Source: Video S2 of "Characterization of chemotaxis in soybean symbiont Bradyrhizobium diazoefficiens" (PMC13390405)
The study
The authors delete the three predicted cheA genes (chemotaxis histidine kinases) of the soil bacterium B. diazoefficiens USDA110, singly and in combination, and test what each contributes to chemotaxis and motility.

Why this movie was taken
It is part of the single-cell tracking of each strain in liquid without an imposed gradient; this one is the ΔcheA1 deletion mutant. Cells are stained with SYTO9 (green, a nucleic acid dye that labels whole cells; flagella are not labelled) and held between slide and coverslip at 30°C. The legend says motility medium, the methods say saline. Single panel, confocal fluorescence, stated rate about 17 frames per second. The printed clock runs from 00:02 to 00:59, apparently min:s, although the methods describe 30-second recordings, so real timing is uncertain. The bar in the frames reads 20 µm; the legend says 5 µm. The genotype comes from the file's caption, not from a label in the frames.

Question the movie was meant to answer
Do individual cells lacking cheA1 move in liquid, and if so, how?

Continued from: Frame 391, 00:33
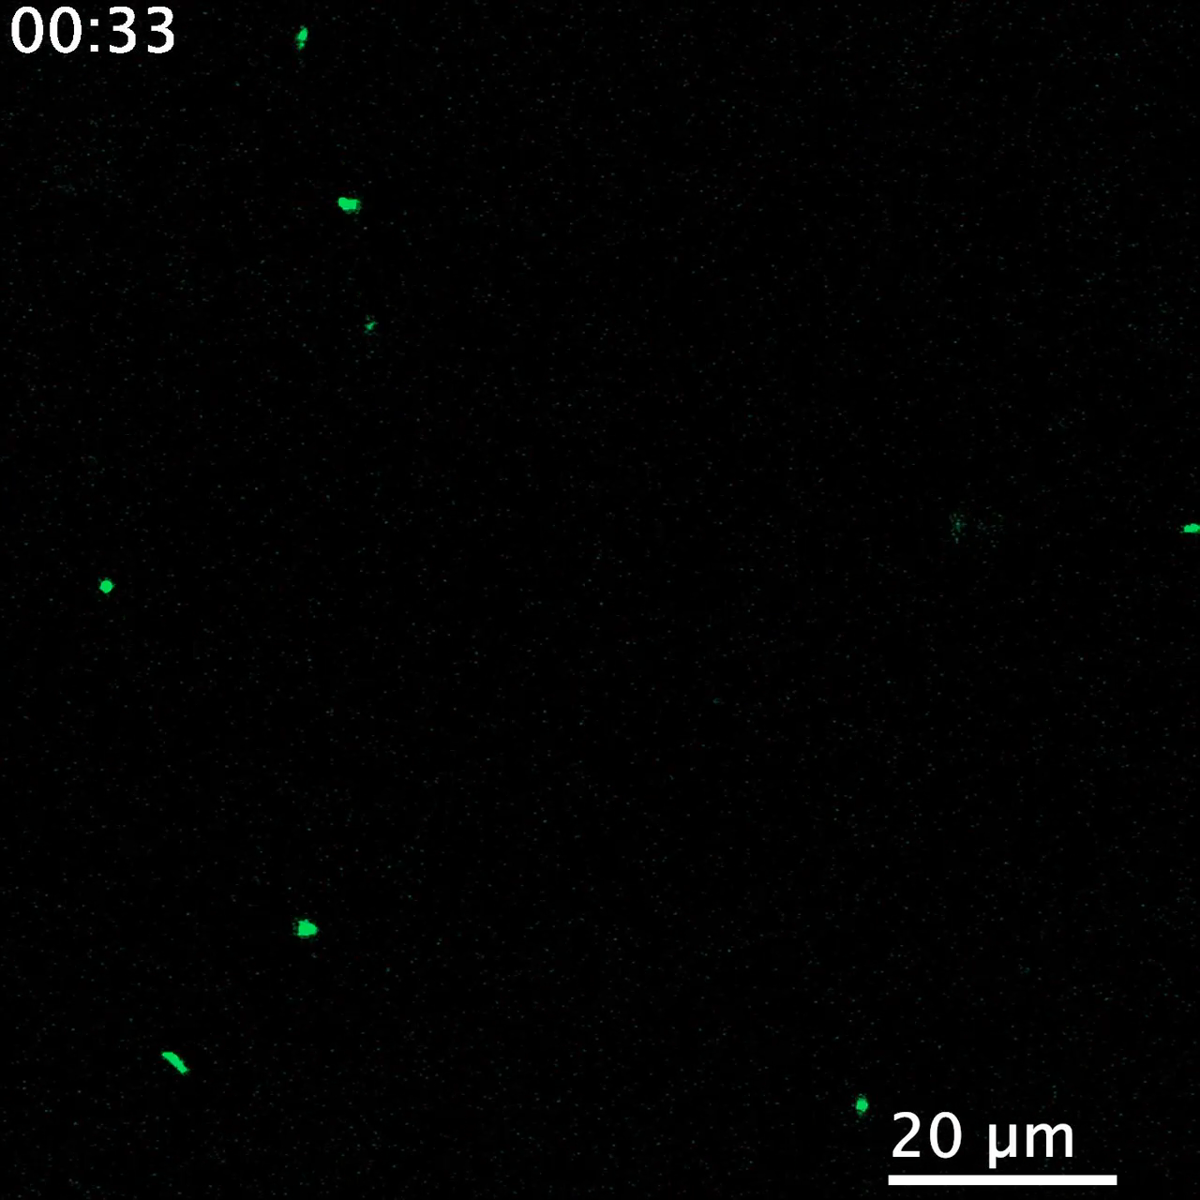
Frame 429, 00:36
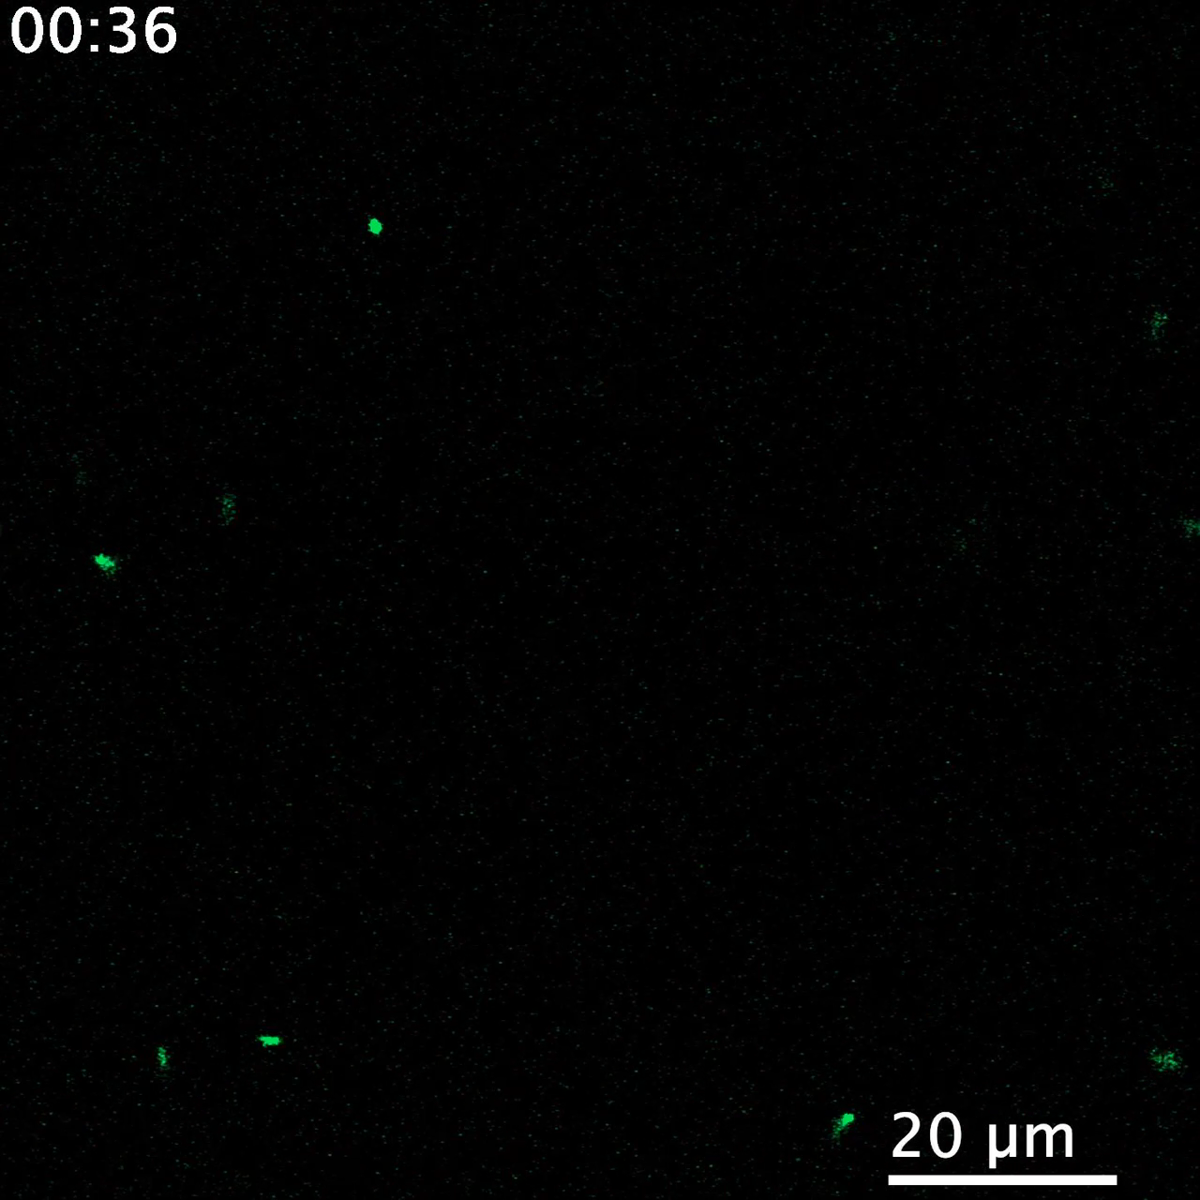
A fast ΔcheA1 cell slows sharply, turns, and runs on, a clear reorientation without CheA1. It enters near the top and swims down at about 23 µm/s to within some 4 µm of the upper resident, drops to roughly 6 µm/s for a fraction of a clock second, then leaves at 20–24 µm/s on a heading turned by about 65–70°. A brief motor pause or change in rotation, with Brownian rotation swinging the slowed body, would produce this, and CheA2 or CheA3 could still command it. The cell blurs at the slow point and lies close to the resident, so a dip through depth or a glancing encounter may have contributed.

A second cell on the left advances about 4 and 5–6 µm on a nearly straight course while dimming, near 10 µm/s, as a slower swimmer slanting through depth would. The rod that slowed at 00:33 leaves the section at once, by swimming on or turning into depth.

The residents still turn and drift 1–3 µm. The compact left cell now lies more side-on after shifting 2 µm, weakening my suggestion that it is held by one pole or simply short.

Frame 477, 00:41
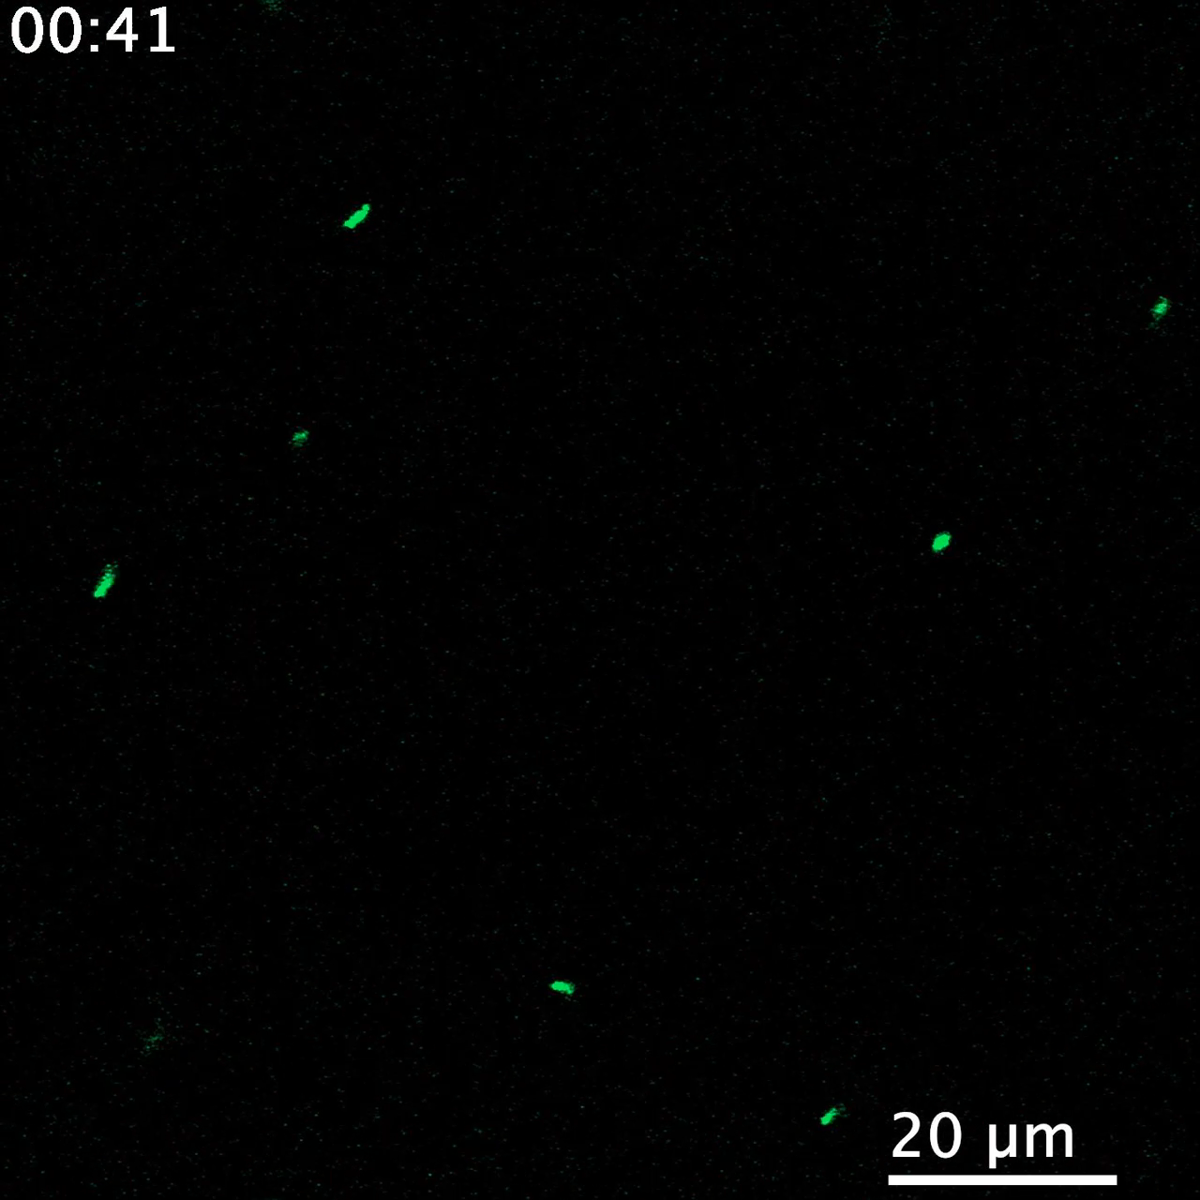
A ΔcheA1 cell reverses in full view, so the motor can still change its direction of thrust without CheA1. Around 00:38 a rod swims in from the left edge toward the lower-left resident, about 11 µm at 25 slowing to 17 µm/s, stops some 4 µm short of it, and within about 0.2 clock seconds heads back along the same line at 15–24 µm/s for about 10 µm. Run–reverse swimming is the commonest way wild-type cells of this species change direction in liquid (PMC4823718). CheA2 or CheA3 may supply the signal, or the motor may switch unaided. A compact cell appears near the same resident and fades within about a second, and another cell runs about 9 µm near the top at 26 µm/s.

A rod in the lower centre sharpens almost in place over a third of a second, so it came in from another depth. It then creeps about 4 µm in 1.4 seconds while swinging irregularly, several times what diffusion predicts, which suggests weak or intermittent thrust. At the lower right edge a cell advances steadily at only 6–8 µm/s, probably slow swimming.

The right-hand cell sharpens over about a second and shifts roughly 2 µm, as passive focus drift predicts. The upper resident tips from end-on to a 3 µm side-on rod, while the left one swings lengthwise, both with little net travel.

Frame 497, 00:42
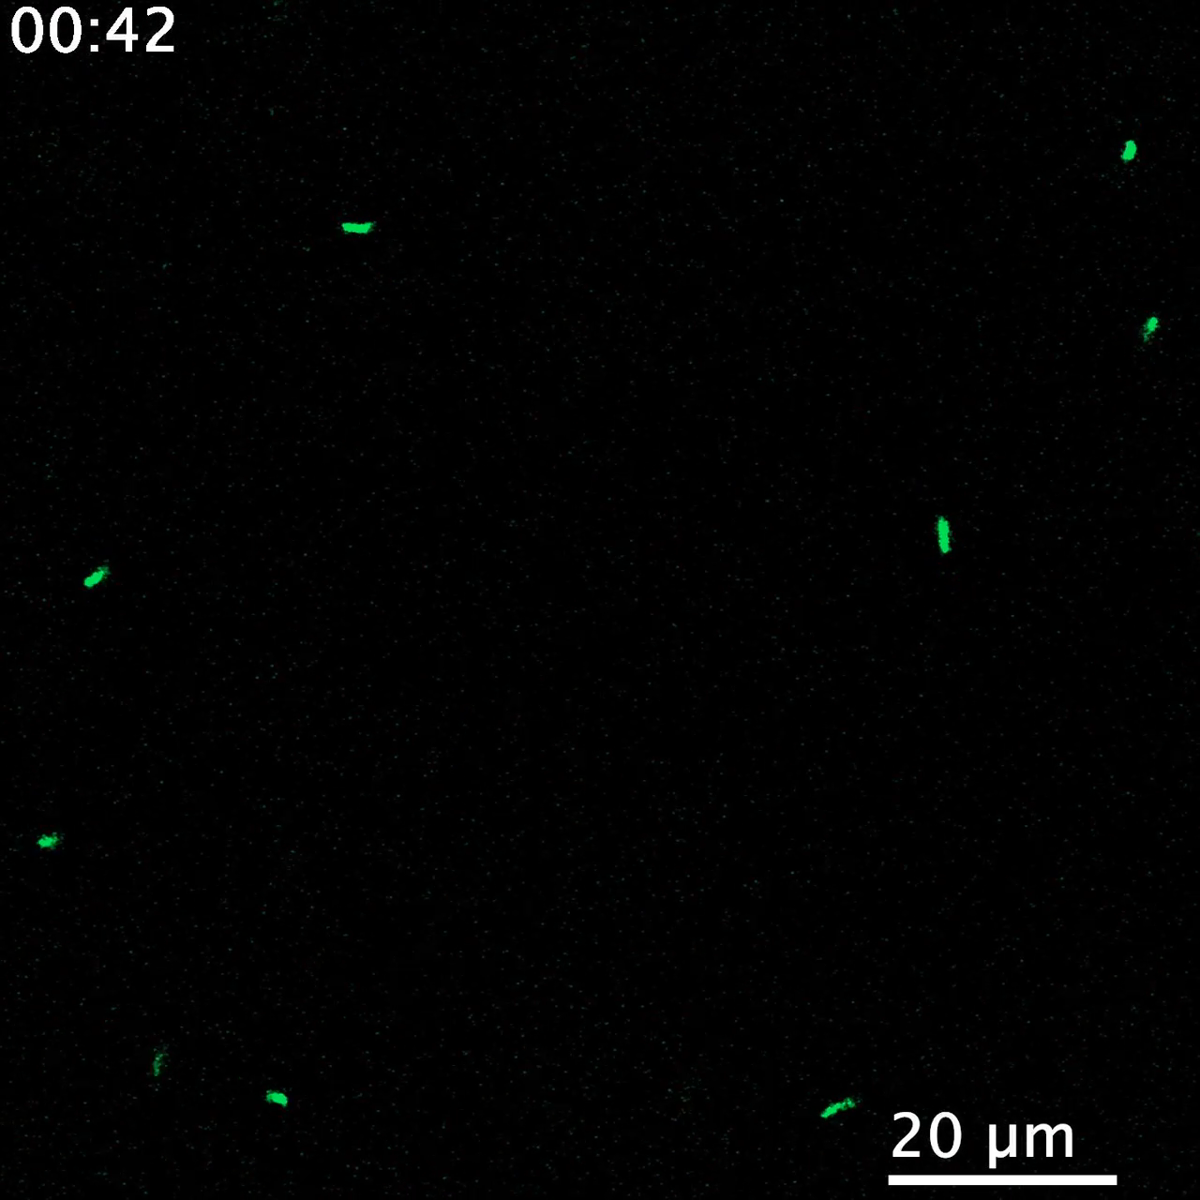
A ΔcheA1 cell swims steadily up the right side. It comes into focus beside the edge cell and takes equal steps, about 8 µm in each third of a clock second, near 23 µm/s by the printed clock and bar, while its heading bends only some 20–30°. The even steps show a run driven by flagella without CheA1, with no visible pause.

At lower left, a cell that appears beside the resident moves off to the right and can be faintly followed for about 8 µm in half a second, near 15–17 µm/s, then shifts only about 0.3 µm in the next look. A stop after a short run is the simplest reading, since it is sharp where it halts.

The lower-centre rod keeps moving down, nearly 3 µm in about a third of a clock second, then dims and leaves. That is too fast for diffusion, so it is probably weakly propelled while angling into depth. The right-hand resident tips from end-on to side-on and swings almost in place, as rotational diffusion predicts. The bottom resident near the scale bar shifts only about 1 µm.

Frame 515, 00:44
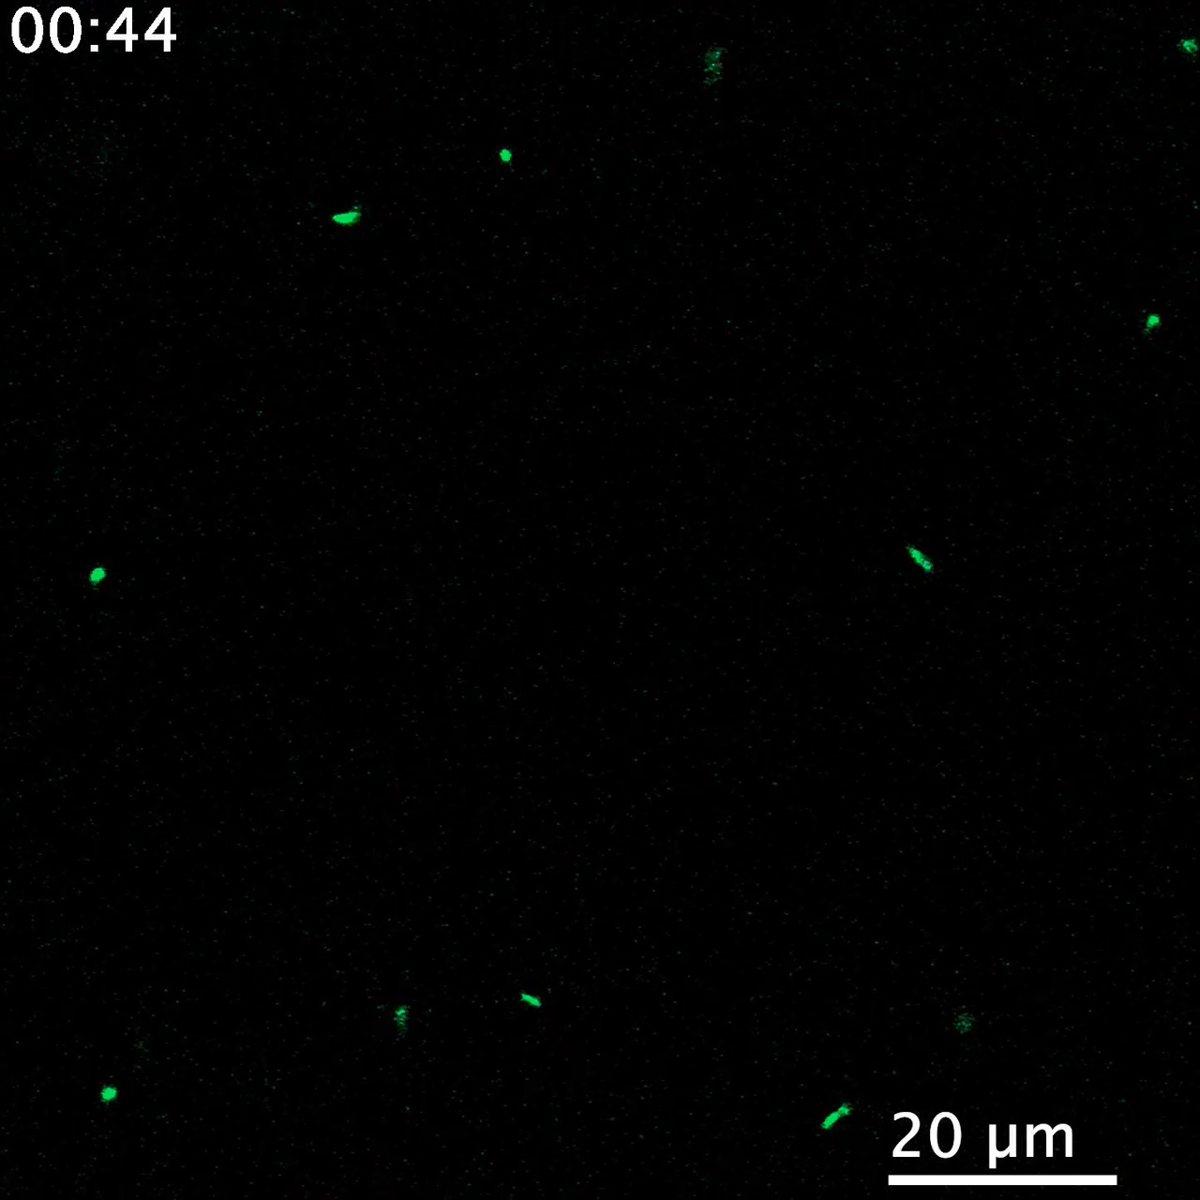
Several ΔcheA1 swimmers change pace, and one backs up, so cells lacking CheA1 still modulate swimming. The right-side runner drops from 23 to about 8–12 µm/s in a single step, its body swinging nearly broadside and its course veering some 40–50°, then wanders on toward the top. It stays sharp as it slows, so this is a real slowing, not a climb through depth. CheA2 or CheA3 acting on the motor could cause it, or a spontaneous pause.

At lower left, the rod that had halted moves about 5 µm back to the left at 14–17 µm/s, then over the next two looks returns to the right by 1 and then about 2–3 µm while dimming. Body and path keep much the same axis, which suits two motor reversals; only the last position is faint. The left-edge cell does the opposite of the runner: it creeps at 7–10 µm/s, then speeds up to about 20 µm/s on a curving course before leaving the section.

The right resident tips through end-on and emerges oblique, drifting about 3 µm; the other residents shift about 1 µm or less, still passive.

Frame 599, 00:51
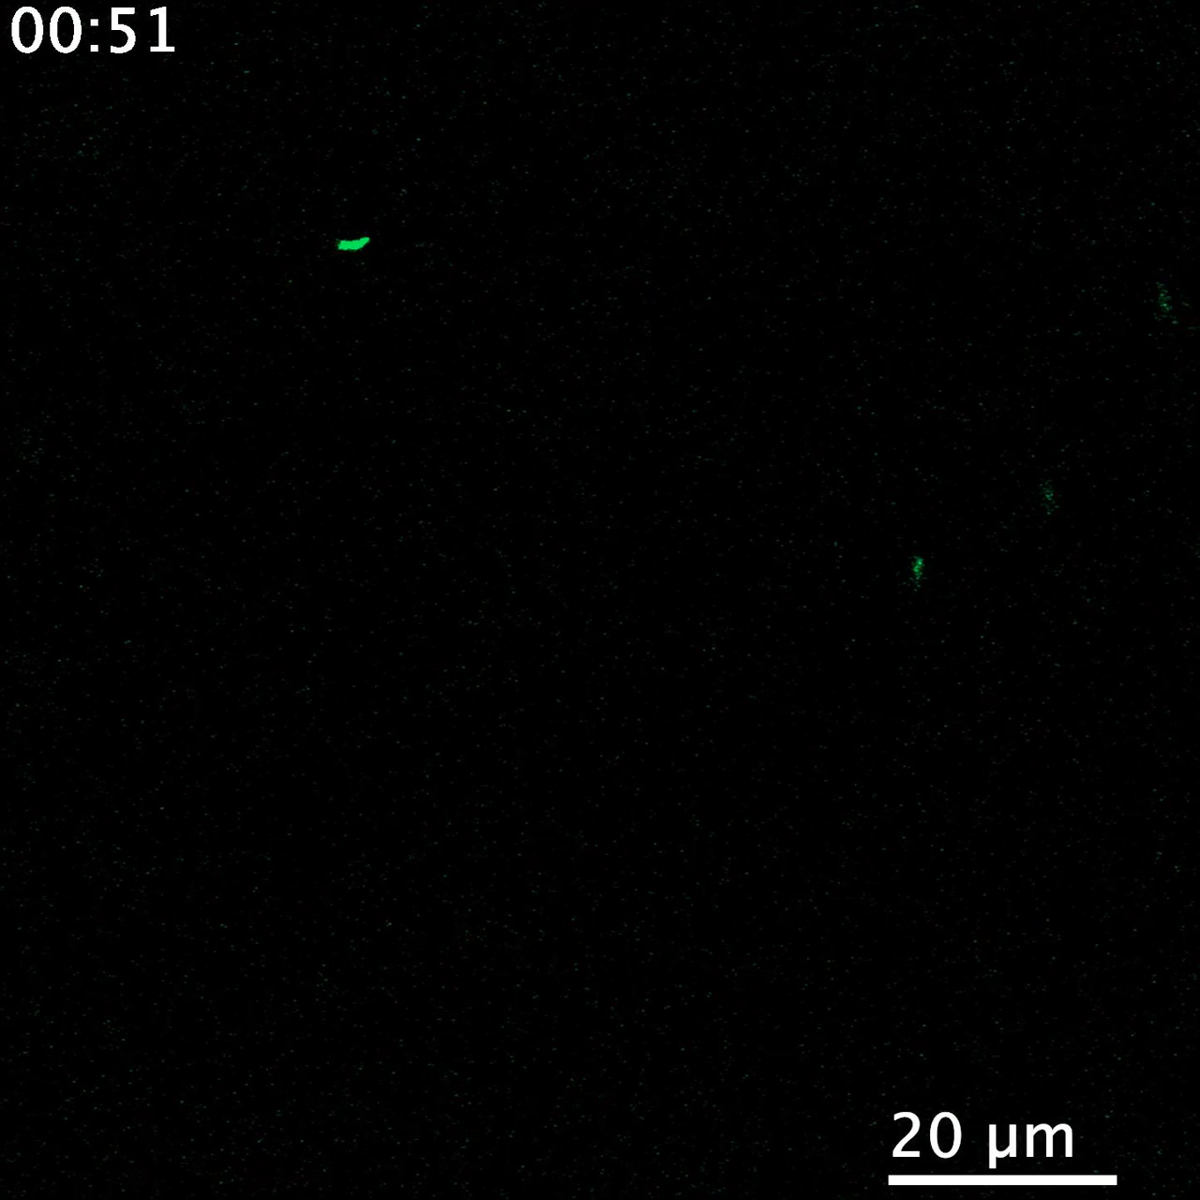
A ΔcheA1 cell draws the longest smooth path yet before the section briefly empties of swimmers. Around 00:46–00:48 it arcs across the top, rising, levelling and curving down, for about 28 µm in 1.7 clock seconds at roughly 16 µm/s. The bend is gradual and the cell does not pause. Curved and circular paths are common in wild-type cells of this species (PMC4823718), so this arc needs no motor switch and no CheA1. Other cells cross in shorter stretches, and a lengthwise rod at lower left stays nearly still for about a third of a second before leaving.

The left and bottom residents fade over 2–4 clock seconds while drifting about 2–3 µm, as cells slipping out of focus would. The upper resident dims, then sharpens again after a net shift of roughly 2 µm, with the same curved rod shape. The right resident looks compact for several sightings, then blurs. Because the upper cell sharpens as the right one dims, a uniform focus change is unlikely to explain everything. By 00:51 almost no swimmer is in the section. With so few cells this lull probably reflects chance and movement through depth, not swimming stopping.

